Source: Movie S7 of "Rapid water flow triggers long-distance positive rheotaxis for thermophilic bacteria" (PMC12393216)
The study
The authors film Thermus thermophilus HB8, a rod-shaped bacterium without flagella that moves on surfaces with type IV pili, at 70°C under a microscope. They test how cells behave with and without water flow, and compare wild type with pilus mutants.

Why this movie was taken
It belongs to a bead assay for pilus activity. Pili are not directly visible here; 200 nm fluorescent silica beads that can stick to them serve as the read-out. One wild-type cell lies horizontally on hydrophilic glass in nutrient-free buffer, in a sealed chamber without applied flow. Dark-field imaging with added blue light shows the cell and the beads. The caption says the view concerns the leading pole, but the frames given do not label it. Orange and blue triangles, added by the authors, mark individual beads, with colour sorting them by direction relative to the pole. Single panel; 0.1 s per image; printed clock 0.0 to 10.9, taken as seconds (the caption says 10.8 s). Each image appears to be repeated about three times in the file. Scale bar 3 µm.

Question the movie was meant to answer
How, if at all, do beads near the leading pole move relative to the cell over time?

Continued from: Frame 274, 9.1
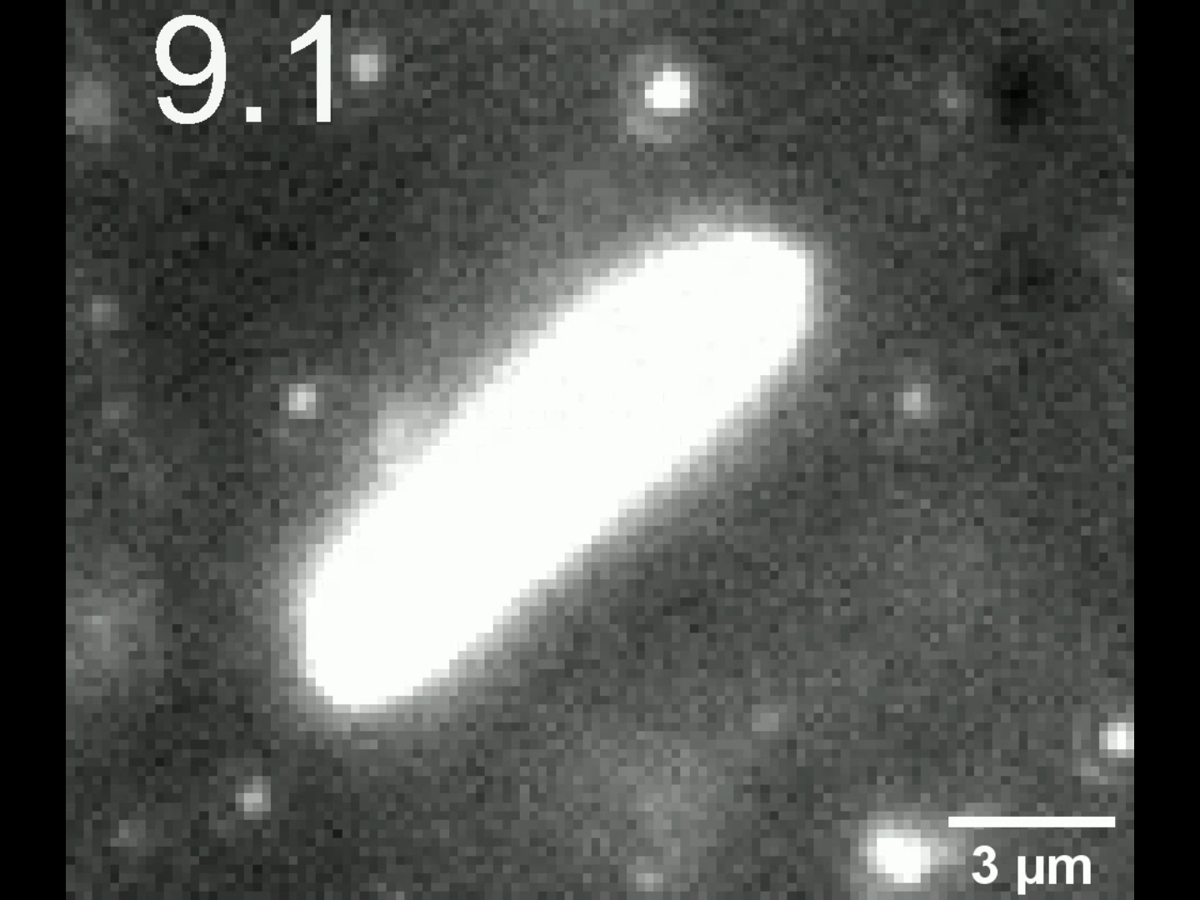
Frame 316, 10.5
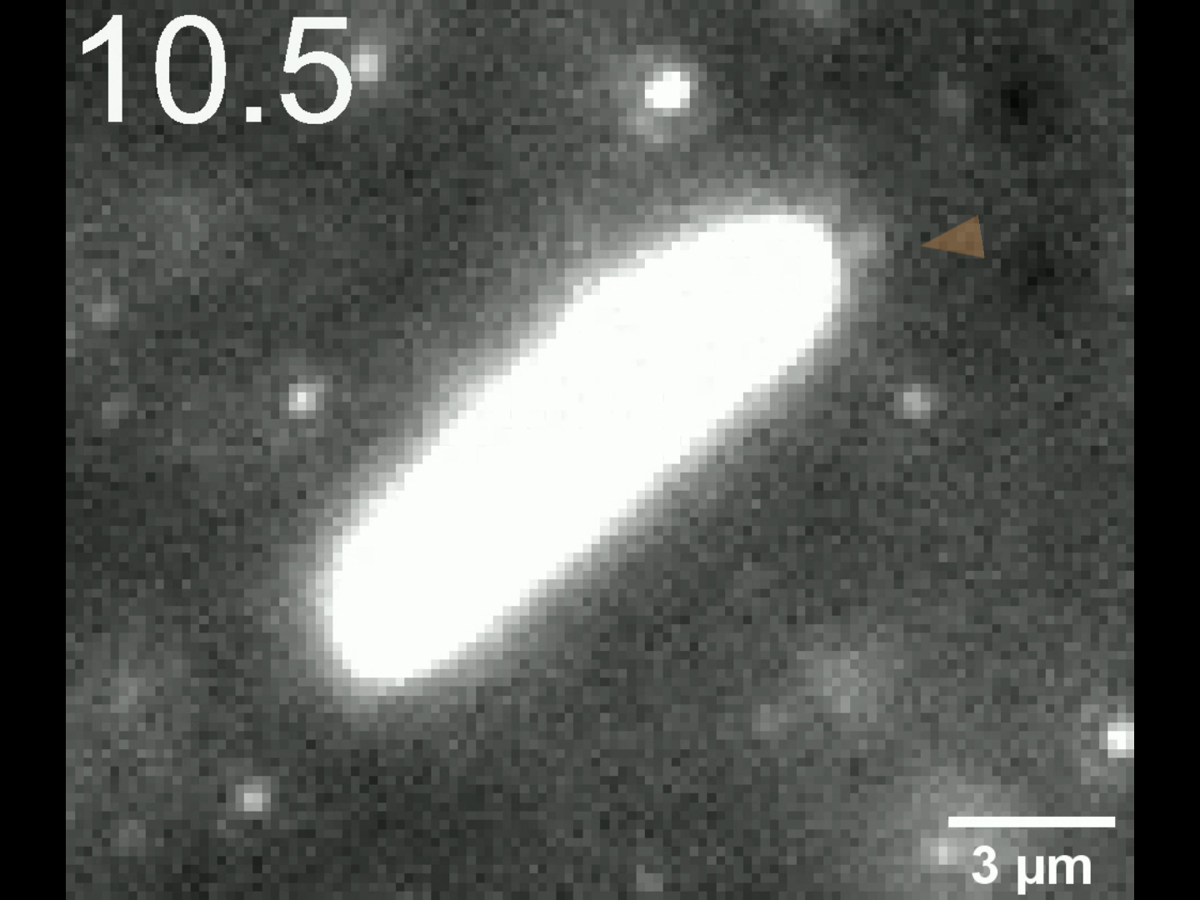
The leading pole probably draws in two more loads in quick succession while the cell keeps crawling. A faint bead marked by the authors from 9.4 lies about 2.9 µm from the pole at 9.5, 1.3 µm at 9.8 and 1.0 µm at 9.9, and nearly touches it by 10.2. If these sightings are one bead, it closes in at about 3.7 µm/s overall, slowing to roughly 2.5 µm/s over the last micrometre; it is so dim at 9.7 that the link is only probable. A second bead, marked from 10.1, is about 1.4 µm away at 10.3 while the first is still visible against the pole, so these are two beads. Its gap falls to about 1.0 µm at 10.4 and 0.6 µm at 10.5, roughly 4 µm/s. PilT-driven retraction of two pili would explain this, though the second track is short.

Not every contact leads to capture. A cluster lies against the pole itself at 9.2 and is gone by 9.3, and another touches the rod's flank around 10.0 and has left by 10.5.

Both poles advance about 0.6–0.7 µm (roughly 0.5 µm/s) past stuck beads, slower than just before, without obvious turning. Anchored pili probably still pull, independently of those handling loose beads.

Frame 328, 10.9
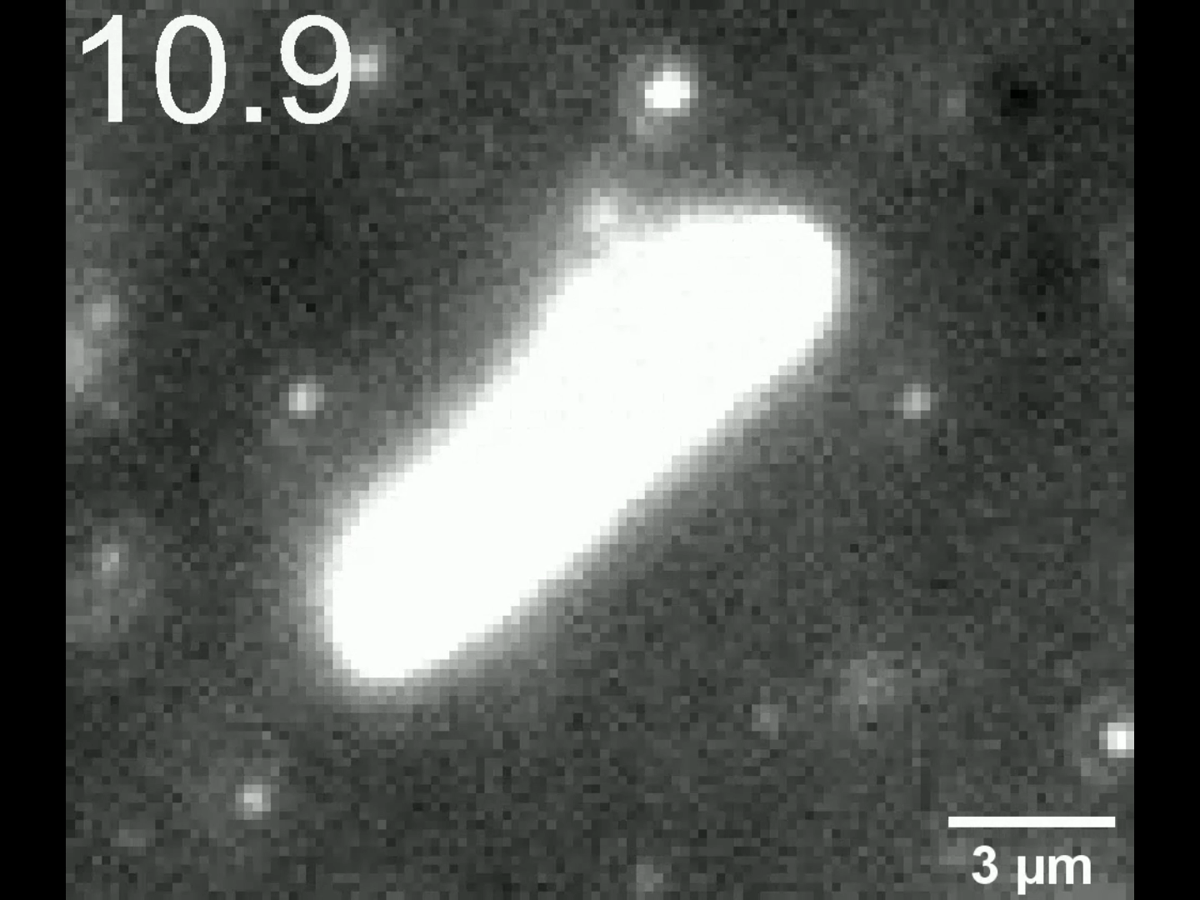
The leading pole probably finishes reeling in its last marked load while the body stalls. The bead about 0.6 µm away at 10.5 is no longer separate from the pole by 10.6, when the tip looks slightly pointed. This completes the second approach, a drop from about 1.4 µm to contact in 0.3 s. A faint, unmarked spot then lies about 1 µm off the pole at 10.7 and probably about 2 µm off at 10.8, before it is lost. Extension or a bead escaping would both fit.

Both poles hold position within about 0.1 µm along the rod, so bead capture again comes without traction.

A blurred particle sharpens against the front flank by 10.9, probably a free bead drifting into focus; its scattered light, not a change in cell shape, likely makes the front look swollen.

Overall, repeated inward runs at about 3–4 µm/s, with slower outward ones, support pili extending and retracting at the leading pole, in line with the 3 and 1 µm/s reported for this species [PMC12024867]. Beads waiting there also jitter less than free particles but more than stuck ones. Without a pilus-less cell here, diffusion still cannot be excluded for each track.

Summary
A *Thermus thermophilus* cell moves by extending type IV pili, attaching them to a surface and retracting them. PilF powers extension and PilT-type ATPases power retraction, as known from other work. Pili anchored to glass pull the body, whereas pili holding loose beads should reel them in.

Here the cell crawled about 4 µm toward one pole in 10.9 s (about 0.4 µm/s on average, the speed reported for this species [PMC12024867]) and turned by a net 7–10°. Stuck beads stayed put, which excludes drift. Travel was uneven: crawling to 1.4, mostly pivoting from 2.8 to 7.0, faster crawling from 7.0 to 9.1, slower crawling to 10.5 and a stall at 10.6–10.9.

Meanwhile beads at the leading pole moved in and out. One probably went out from 0.3 to 1.4, at about 1.2 µm/s relative to the pole, and came back by 2.1. Others came in at 4.9–5.3, 6.6–7.4, 8.1–8.6, 9.5–10.2 and 10.3–10.6, mostly at about 3–4 µm/s. Outward movements recurred around 6.7–7.3. Repeated pilus extension and retraction is the likeliest explanation.

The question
The movie answers this largely. Beads near the leading pole move both toward and away from it, repeatedly, and faster than the cell crawls. The clearest inward run is at 8.1–8.6, when a bead's gap falls from about 2 µm to zero in successive samples. The longer, fainter run at 6.6–7.4, the paired approach at 4.9–5.3 and two successive beads at 9.5–10.6 support it. Outward movement is best seen at 0.3–1.4 and, for one bead, at 6.7–7.3. Around 7.0, beads moved in opposite directions at the same pole, which argues against a shared current. The speeds fit the 3 µm/s retraction and, less closely, the 1 µm/s extension reported for this species [PMC12024867]. Beads hovering near the pole shifted about 0.3–0.5 µm per 0.1 s, between a free cluster (about 1 µm) and beads stuck to the glass (well under 0.1 µm), as tethered beads should.

What remains unproven is the cause. The pili are unseen, bead identities are sometimes uncertain, and diffusion could mimic individual short tracks without a pilus-less cell for comparison. The study's matching film of another wild-type cell's lagging pole also shows beads coming in, so inward movement is not peculiar to the leading pole.

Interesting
1. Bead capture and crawling seem uncoupled. Beads arrived while the body stalled (5.1–5.3, 10.6), yet crawling continued after a capture (8.7–9.1). Separate pili may handle beads and glass. I am moderately sure of the timing and less sure of the cause. Labelled pili tracked together with cell position would test it.

2. Beads came in several times faster than the body crawled. Anchored pili may slow under load, oppose one another or work against rear adhesion; earlier work also took this difference to mean that several pili act together [PMC12024867]. The difference is clear, but its cause is a guess. Optical-trap retraction at varied loads, or crawling on less adhesive glass, could separate these possibilities.

3. A bead may have changed from free to held. It moved in large steps until about 7.0, then stayed about 2 µm from the pole until 8.1, swinging about 1.3 µm around it at 7.9–8.1 before its inward run. This could show capture by an extended pilus that stalls, pivots or bends, and then retracts. My confidence is moderate for the holding and low for the capture, which rests on an assumed identity. Faster three-dimensional tracking, comparing wild type with pilus-less and PilT-deficient cells, would test it.

